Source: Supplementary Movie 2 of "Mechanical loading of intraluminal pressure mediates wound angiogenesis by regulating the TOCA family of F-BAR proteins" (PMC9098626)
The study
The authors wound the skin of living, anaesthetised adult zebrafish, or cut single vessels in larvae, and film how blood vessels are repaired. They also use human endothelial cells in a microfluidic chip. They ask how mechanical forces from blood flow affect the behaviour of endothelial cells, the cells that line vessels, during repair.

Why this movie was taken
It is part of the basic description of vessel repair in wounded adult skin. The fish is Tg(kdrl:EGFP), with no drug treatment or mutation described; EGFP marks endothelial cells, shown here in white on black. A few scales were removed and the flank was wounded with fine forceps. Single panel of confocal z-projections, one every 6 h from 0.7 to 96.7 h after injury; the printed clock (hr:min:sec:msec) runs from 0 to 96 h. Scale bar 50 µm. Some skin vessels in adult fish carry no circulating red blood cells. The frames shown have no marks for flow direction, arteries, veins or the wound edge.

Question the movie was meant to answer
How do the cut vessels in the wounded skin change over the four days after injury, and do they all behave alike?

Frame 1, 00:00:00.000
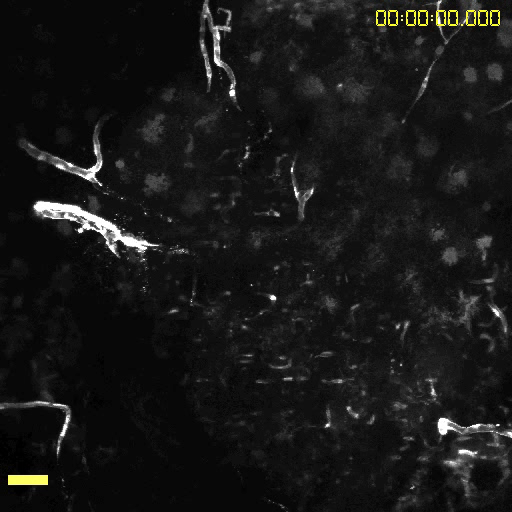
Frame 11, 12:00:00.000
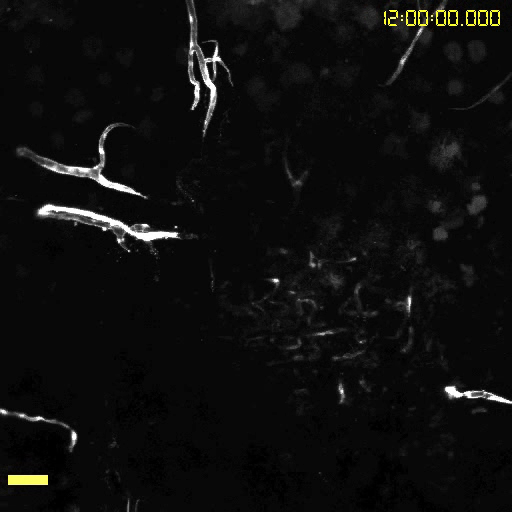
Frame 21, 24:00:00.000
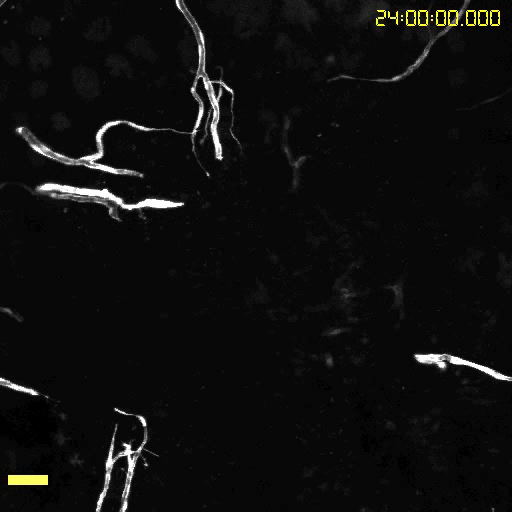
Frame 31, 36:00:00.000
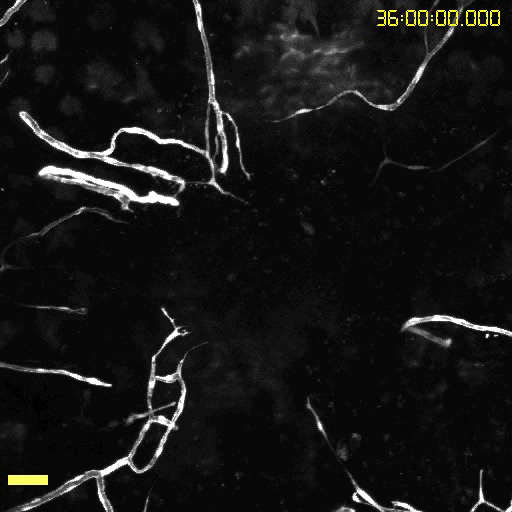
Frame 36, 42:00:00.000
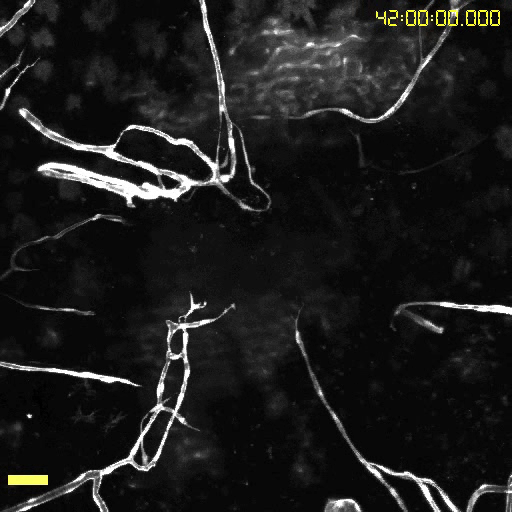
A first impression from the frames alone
Neighbouring cut ends behave oppositely, and the wide ones are those that stay put. Seen: the thin stump and side branch of the pair extend fine processes by 12-36 h, while the thick stump tens of µm away does not advance until its neighbours join it. The wide bright stump likewise barely lengthens beside a branched vessel that sprouts. The rounded stump seen later is also wide and blunt. Ends this close should share similar growth factors and oxygen, so the difference probably lies in the vessel: pressure-stretched wall, flow side, artery or vein identity, or mural cover. Inference: calibre at the time of injury may predict which ends advance. The slim far-flank stump also fails to advance, so calibre alone cannot be the rule.

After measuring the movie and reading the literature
Cut artery stalls while neighbouring cut vein grows
In one healing fish skin wound, a thick cut vessel lengthens little while a thinner one tens of micrometres away grows quickly; the source paper already labels the first as the artery (inflow side) and the second as the vein (outflow side), and explains such differences by blood pressure rather than by starting width.

Two cut vessels lie side by side at the upper left of the wound: one pair, in one fish. The thin vessel grows. Its main end lengthens from 18 to 94 µm in 30 h, measured from its own branch point, and its side branch reaches the vessel above by about 24 h. The thick one grows less, but it is not arrested as the first reader wrote. Its right tip advances 25-30 µm by 18 h and then stops, well before neighbours join it at 36-42 h. Only its two lower side stubs stay put, judged by eye.

The width difference is partly composite. The thick trunk measures 18-19 µm at first against 11-13 µm, yet it is saturated and made of two parallel tubes, and its advancing tip is no wider than other vessels. Before injury the trunk was already thick, with erythrocyte-free companions.

The source paper reports this contrast on these very vessels. Figure 1a labels the thick vessel as artery, upstream, and the thin one as vein, downstream, and the text cites this movie. The paper ran the test the first reader proposed: removing the supply of an upstream stump in adult skin lets it elongate. It also shows that upstream tips are relatively wide and that larval ones shrink when flow stops, and that hypoxia does not differ between the two kinds of end. Pressure on the blind inflow end is the best-supported cause, but it is untested in this fish.

Starting calibre as an independent predictor is not supported. In the one other movie where both ends could be measured, upstream prongs were as thin as the downstream vessel (6.6-7.8 against 7.8 µm), yet the downstream end crossed most of the gap. Artery or vein identity cannot be separated from flow side here. The paper finds the same bias in cut arterial and venous larval vessels, and another zebrafish wound study finds arteries contribute readily, although fin regeneration draws tip cells from veins.

Several details fit less neatly. The bundle's advancing tip carries no arrowhead and may be a companion vessel (inference). A slim V-labelled vessel at far right stalls for four days. Of the ends marked in Fig. 1a at 0.7 h, 0 of 2 red stubs below the artery and 4 of 5 blue ends elongate by eye; one red and one blue mark by the top vessel could not be matched. These are caveats. The observation is sound in outline, already published and already explained.

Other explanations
1. Calibre at injury predicts which end advances. For: trunk width in this one pair. Against: Movie 4 upstream prongs (6.6-7.8 µm) match the downstream vessel (7.8 µm), yet the downstream end covers most of the gap; the slim far-right stump stalls; width is confounded with A/V identity and bundling. Test needed, many stumps measured before wounding, cannot be run from these movies. 0.05.
2. Artery or vein identity independent of pressure. For: A stalls and V grows; in fin regeneration tip cells come from veins. Against: the paper reports the same bias for cut arterial and venous larval ISVs; arteries contribute readily in another zebrafish wound. Not separable in this movie, where A and upstream coincide. 0.1.
3. Mural cover: argued against by the paper for larval ISVs only; untested in adult skin. 0.03.
4. Artefact (drift, saturation, projection): saturation and bundling exaggerate width, but the growth difference survives internal landmarks and thresholds. 0.02.

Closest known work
PMC9098626 (opened; source): same vessels, same contrast, tip-width link and supply-removal test. Left over: absolute starting calibre as predictor, which the evidence here does not support.
PMC4275597 (opened, passages): vein-derived tip cells form arteries in fin regeneration and mouse retina; same venous bias, no pressure or stump width.
PMC6028026 (opened, passages): in zebrafish wounds both arteries (55.6-84.7% of length) and veins (15.3-44.4%) contribute; argues against a plain artery-versus-vein rule.
PMC8175085 (not opened; listing only): endothelial Erk in regenerative angiogenesis.
Noishiki 2019, the paper's reference on adult skin wounds, was not found in the searchable set.

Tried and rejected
- Calibre rule: rejected as a general rule by Movie 4 widths and the slim stalled stump.
- Strict arrest of the thick bundle: rejected; its tip gains 25-30 µm by 18 h.
- Automatic tip tracking of the far-right stump failed in several frames (wrong component or missing width), so no growth value is claimed.
- Top vessel: skeleton ends could not be matched securely to the red and blue marks; its fork also shifts. Not counted.
- Movie 3 upstream width unreliable (quartiles 6.9-12.9 µm beside a saturated bundle); not used.
- Left ends of both trunks not treated as cut tips: they look like places where vessels leave the projection, and Fig. 1a gives them no arrowheads (inference).
- Fig. 1 was viewed in the first batch of calls, so the measurements were not blind to the labels.

